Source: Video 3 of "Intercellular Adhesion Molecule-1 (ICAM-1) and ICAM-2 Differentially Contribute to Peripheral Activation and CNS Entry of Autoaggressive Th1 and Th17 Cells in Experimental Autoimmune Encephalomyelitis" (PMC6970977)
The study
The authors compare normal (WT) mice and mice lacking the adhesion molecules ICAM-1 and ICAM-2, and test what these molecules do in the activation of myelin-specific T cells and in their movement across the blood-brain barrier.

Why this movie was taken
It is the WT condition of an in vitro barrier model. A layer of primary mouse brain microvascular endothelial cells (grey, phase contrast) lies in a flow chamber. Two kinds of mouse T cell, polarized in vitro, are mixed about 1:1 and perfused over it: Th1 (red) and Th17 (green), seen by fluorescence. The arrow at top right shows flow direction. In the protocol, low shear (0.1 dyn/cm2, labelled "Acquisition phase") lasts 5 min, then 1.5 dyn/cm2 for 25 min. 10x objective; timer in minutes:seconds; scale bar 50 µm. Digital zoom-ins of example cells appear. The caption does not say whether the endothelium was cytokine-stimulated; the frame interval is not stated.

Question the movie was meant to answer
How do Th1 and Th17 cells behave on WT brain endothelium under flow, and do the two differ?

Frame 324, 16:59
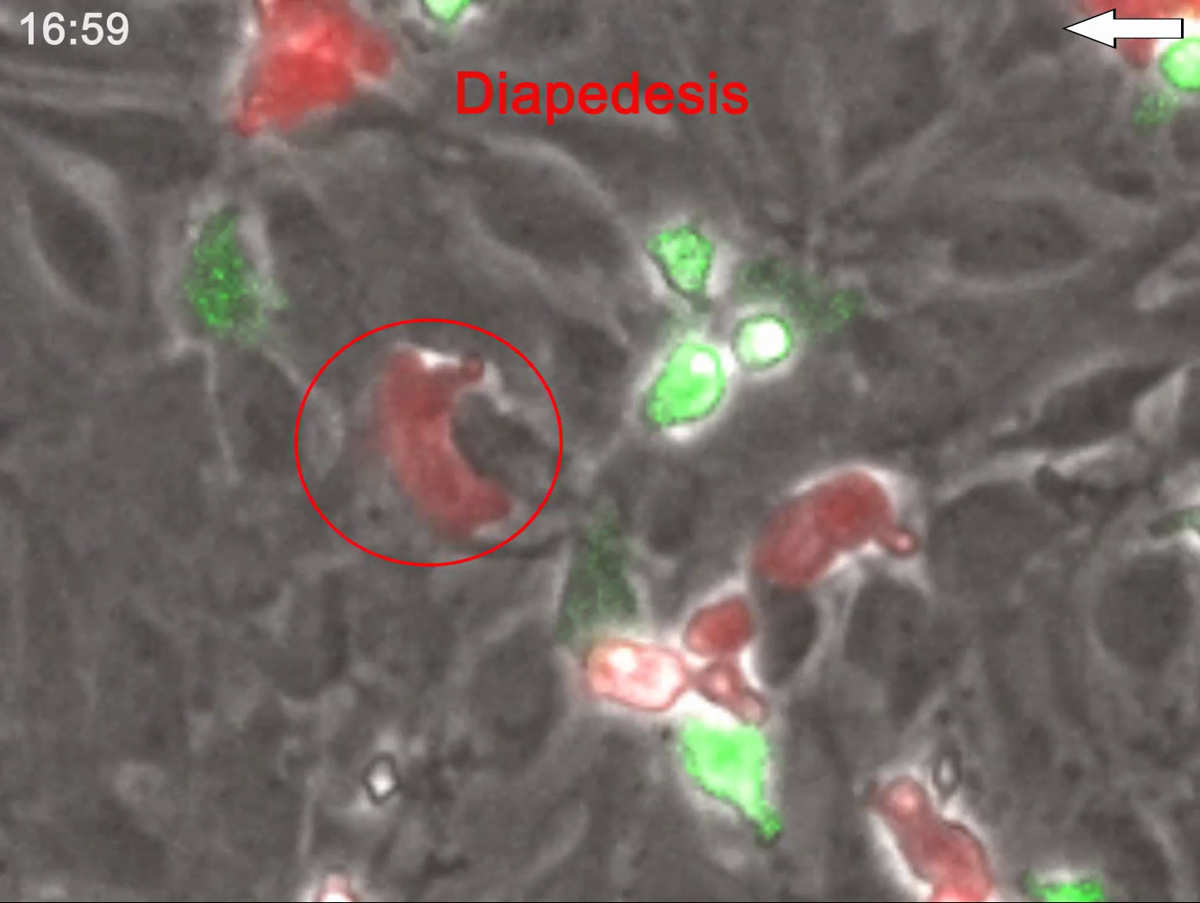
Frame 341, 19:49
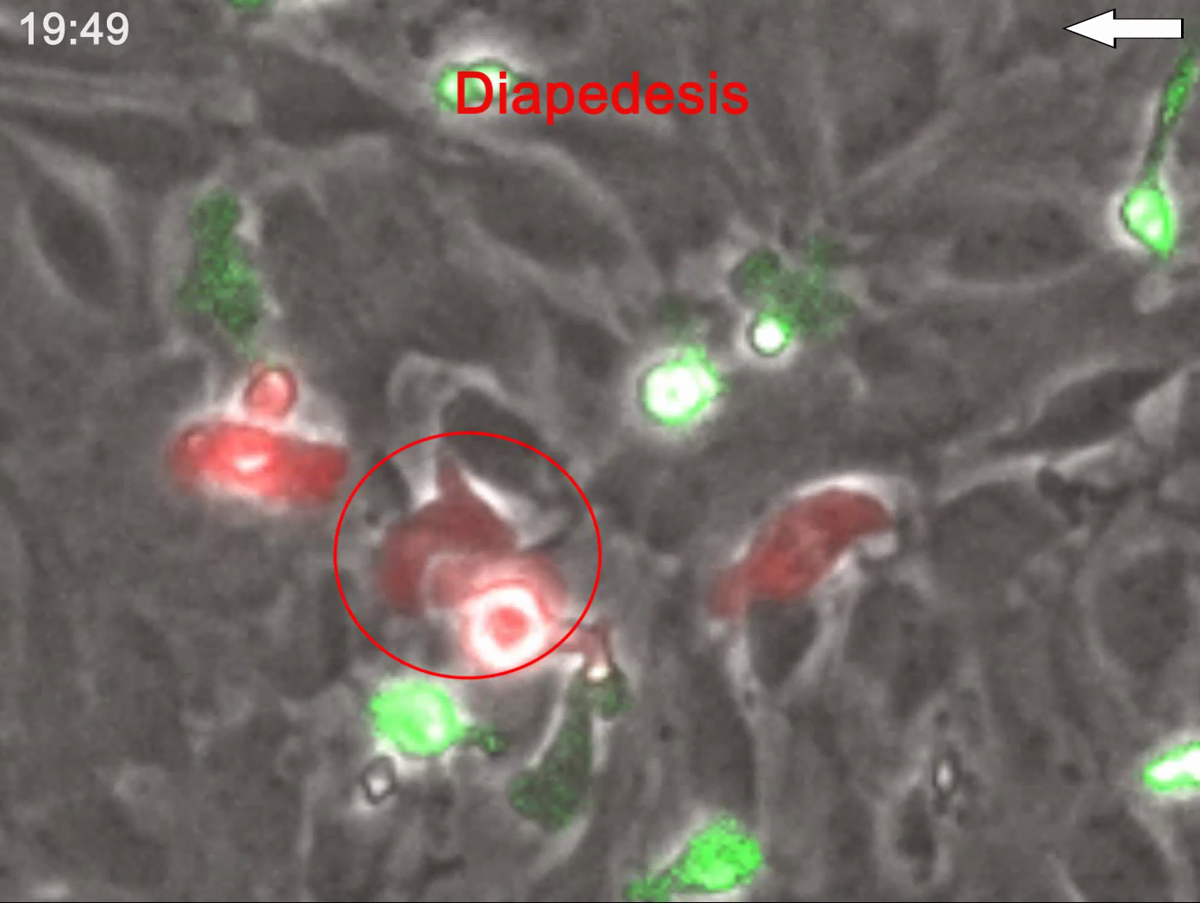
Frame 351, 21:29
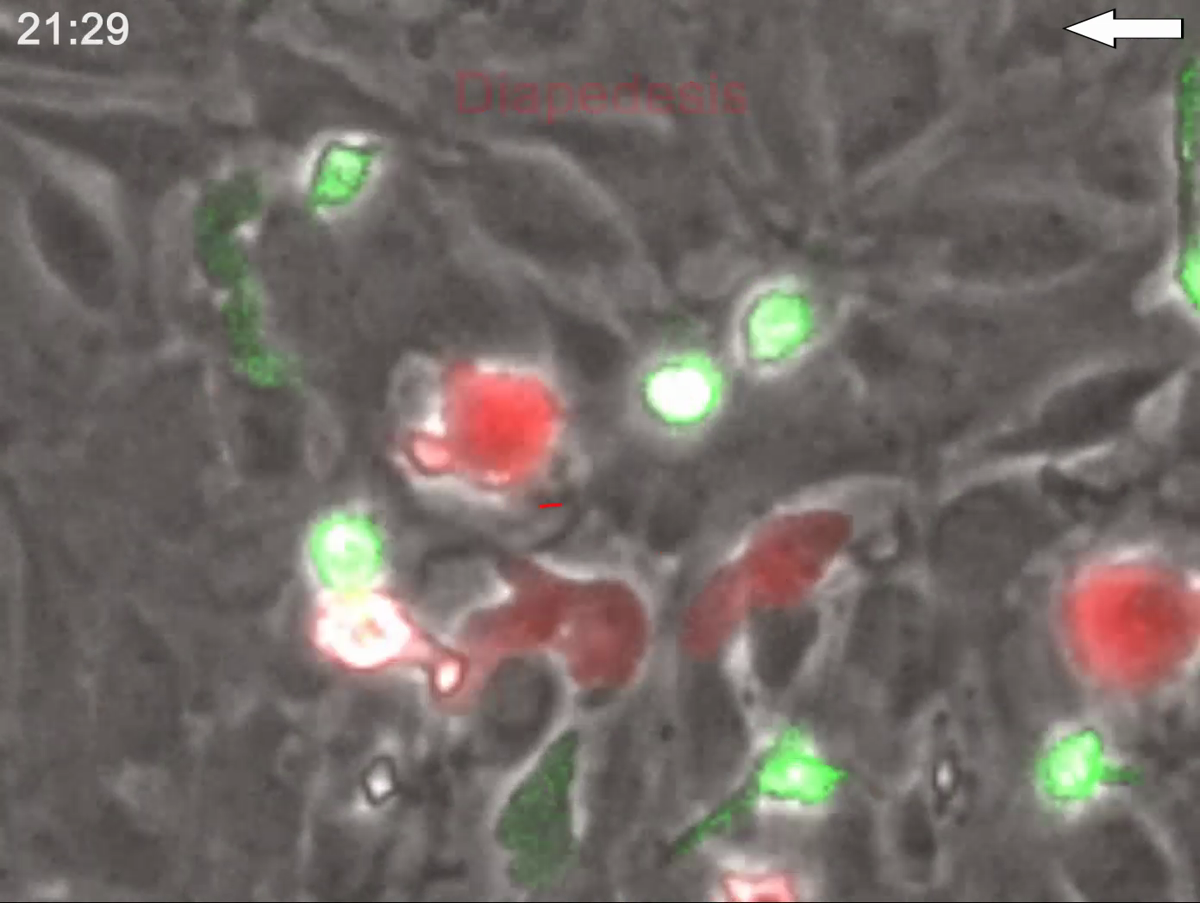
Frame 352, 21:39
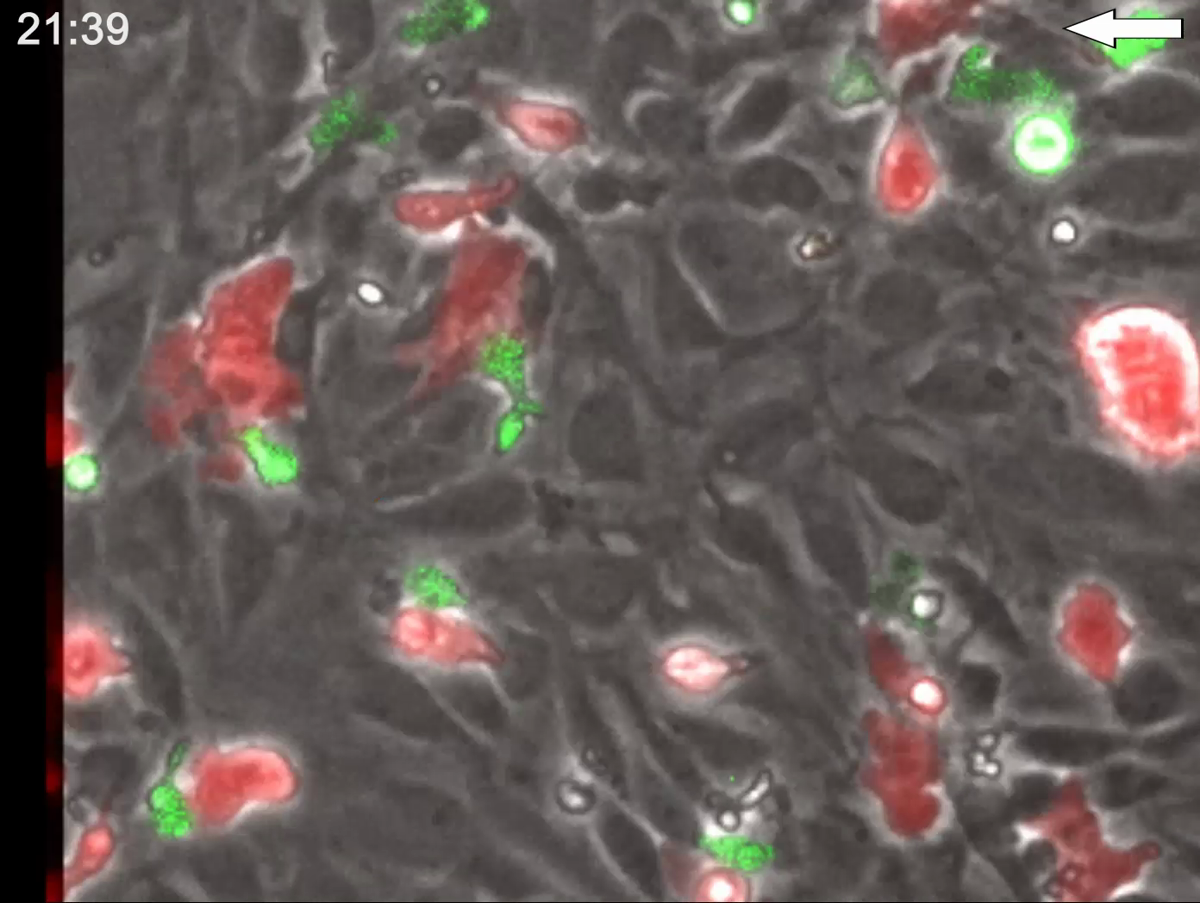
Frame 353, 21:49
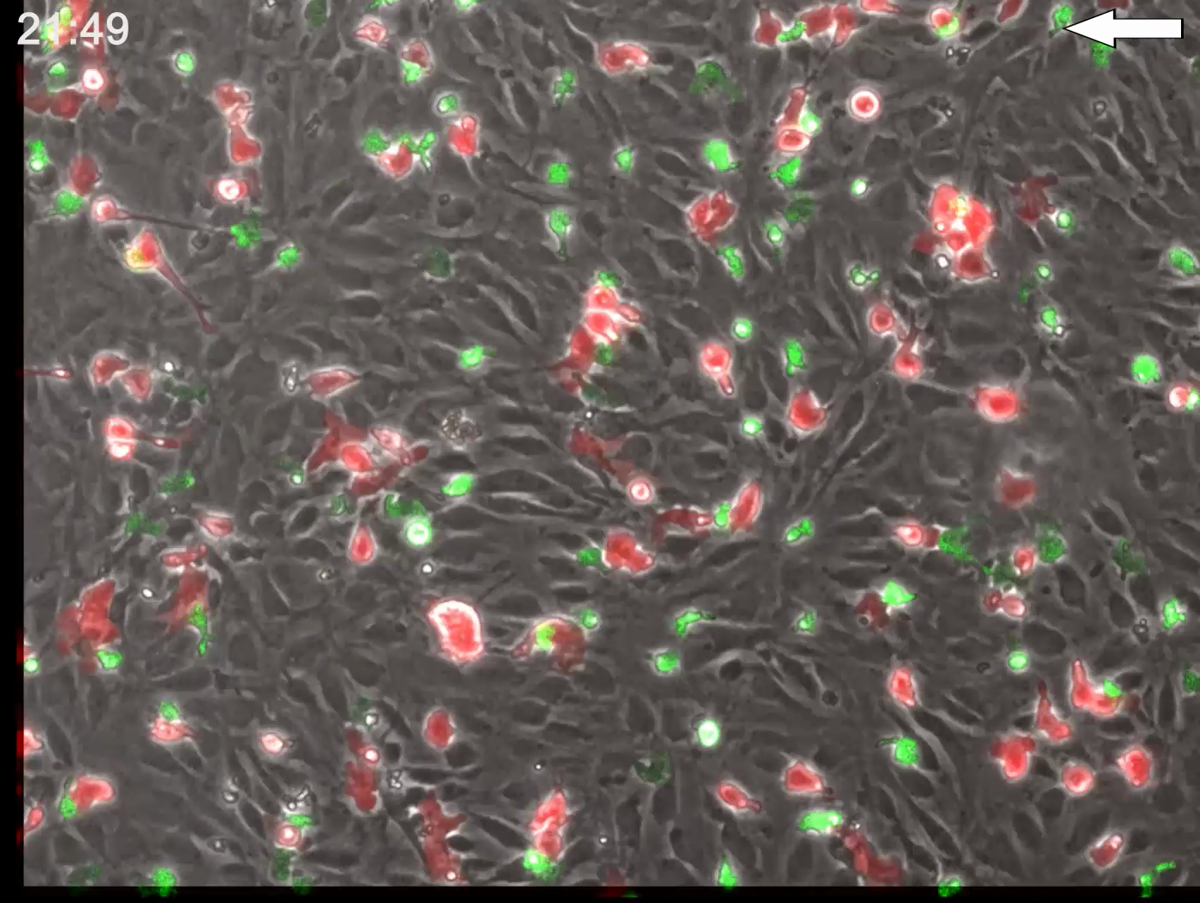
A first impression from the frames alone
A Th17 cell seems to abort diapedesis and take its volume back to the luminal side. Seen: the bright luminal body shrinks to a small knob while a dim, halo-poor patch spreads beside it (16:59 to 20:29). By 21:29 the patch is gone and a larger haloed body sits where the knob was. Inference: a protrusion under the endothelium was withdrawn, so volume transfer past the barrier can reverse late. The knob stays small for minutes first, which suggests a stalled checkpoint, perhaps nuclear passage or failure to widen the pore. The alternative is two cells: an already crossed cell leaving while the knob cell independently re-rounds.

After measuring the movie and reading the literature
A T cell seems to back out of crossing
In one cell in one movie, an immune cell that appeared to have pushed most of its body under a layer of brain blood-vessel cells pulled it back in about one minute and rounded up again on top, instead of finishing the crossing.

This rests on one cell in one movie. The tests that would settle it, a z-stack, a nuclear or junction label and unsaturated raw signal, cannot be run on this file.

A T cell that crosses brain endothelium under flow changes its look in phase contrast: the bright, haloed body shrinks while a dark, dim, flat part spreads. A nearby Th17 cell does this completely. In about 110 s its bright area falls from 3491 px to zero while its dim area grows to 7780 px. That single measured crossing is my reference.

The target starts the same way. From about frame 317 a dim patch grows from the upstream side of a rounded Th17 cell. It reaches 87 µm2, draws back to about 60, then advances to 120 µm2, 88% of the reference area. The knob falls to about 25 µm2. From frame 345 to 351, about one minute, the patch shrinks to almost nothing and a haloed 76 µm2 body returns. Body and patch areas are anticorrelated (r = -0.90), though my masks exclude each other, which builds in part of this. The stronger evidence is the frame strip: the patch contracts into the body and no green object leaves. Other dim, spread cells stay dim and flat in the same frames, against a focus change.

Measurements that went against the reading: displayed green signal is not conserved, rising by about 40% from frame 324 to 351, as the knob is saturated; the knob was at its smallest for about 80 s, not minutes; and no second case was found. The scan recovered this event when downsampled, but the 7 candidates in this movie and 8 of 22 viewed in the ICAM-1/-2-deficient movie were not convincing. It ended before this event's clock time and its false-positive rate is unknown.

So withdrawal by one cell is seen. That the patch lay under the endothelium is inferred; a luminal lamella remains possible. The cause is untested. Published mutant T cells that push cytoplasm through but fail to finish (PMC3777879, PMC7308091) make a nuclear checkpoint plausible, nothing more. The fate after 21:29 is unknown.

The source paper already scores "partial diapedesis" and plots it in Figure 4B,C and Supplementary Figure 5A. In the passages read it does not separate stalled from withdrawn cells. What is left as new is one timed example of apparent late, complete withdrawal: a modest addition to a known category.

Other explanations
1. Two cells: a crossed cell leaves while the knob cell re-rounds. About 0.05. For: crowded area; other Th17 cells touched the pair until about frame 323; the display cannot show conserved signal. Against: no green object moves away in frames 343-351 and the patch shrinks toward the body.
2. One cell, but the patch is a thin lamella on the luminal surface (deep probing). About 0.15. For: no z data; crawling Th17 cells also flatten. Against: the patch is dim and halo-poor like the completed crossing, while crawlers in the field are brighter with haloed edges. This was judged by eye.
3. Focus or display change. Under 0.03. For: the body looks softer in frames 349-351. Against: the retraction runs frame by frame from 345, while other dim, spread Th17 cells in the same frames stay dim and spread.
4. True reverse transmigration of a fully crossed cell. Not this: a luminal knob is visible throughout.

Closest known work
Nearest:
- PMC6970977 (source; passages, Figure 4 and Supplementary Figure 5 opened). Same cells and assay; incomplete diapedesis is already a scored class. What is left: one timed example showing that such an attempt can end in full withdrawal.
- PMC3777879 (opened at search terms). Same: T cells under flow on brain endothelium put pseudopods, even much of the cytoplasm, under the endothelium and fail to finish; myosin-IIA is needed to squeeze the nucleus. Differs: mutant cells that stay stuck; retraction is mentioned only in a discussion sentence, as something such stuck cells may be unable to do.
- PMC7308091 (opened at search terms). Same: scores attempted versus completed crossing by phase-halo loss. Differs: FMNL1 knockout cells that keep their halo; full retraction is not described in the passages read.
- PMC8121105 (opened at search terms). Protrusions extend and retract into barrier endothelium during crawling; extent relative to this event not compared.
- PMC4504024 (abstract opening only). Neutrophil reverse transmigration; other cell type, abluminal-to-luminal.
- PMC6460670, PMC10204262, PMC6996191 (opened at search terms): nothing on partial or retracted crossing.

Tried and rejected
- Conservation of total green signal: fails as a test; displayed green excess rises from about 181,000 to 251,000 because the knob is saturated.
- Following the cell after frame 351: frame 353 could not be registered to this field. At 29:56 (frame 256) a dim Th17 patch and haloed Th17 cells lie close to the site, but registration is weak (score 0.19) and the gap of over 8 min prevents linking identity. A later successful crossing is possible.
- Automated scan for further reversals: viewed candidates were crawling or luminal shape change, contacts with other cells, or cells at the frame edge; 14 of 22 Video_4 candidates were not viewed.
- Nuclear or pore checkpoint: cannot be tested; no nuclear or junction label.
- Rates for Th1/Th17 or WT/deficient endothelium: not attempted on one event.
- No further measurement was run for this revision because the call budget was spent.

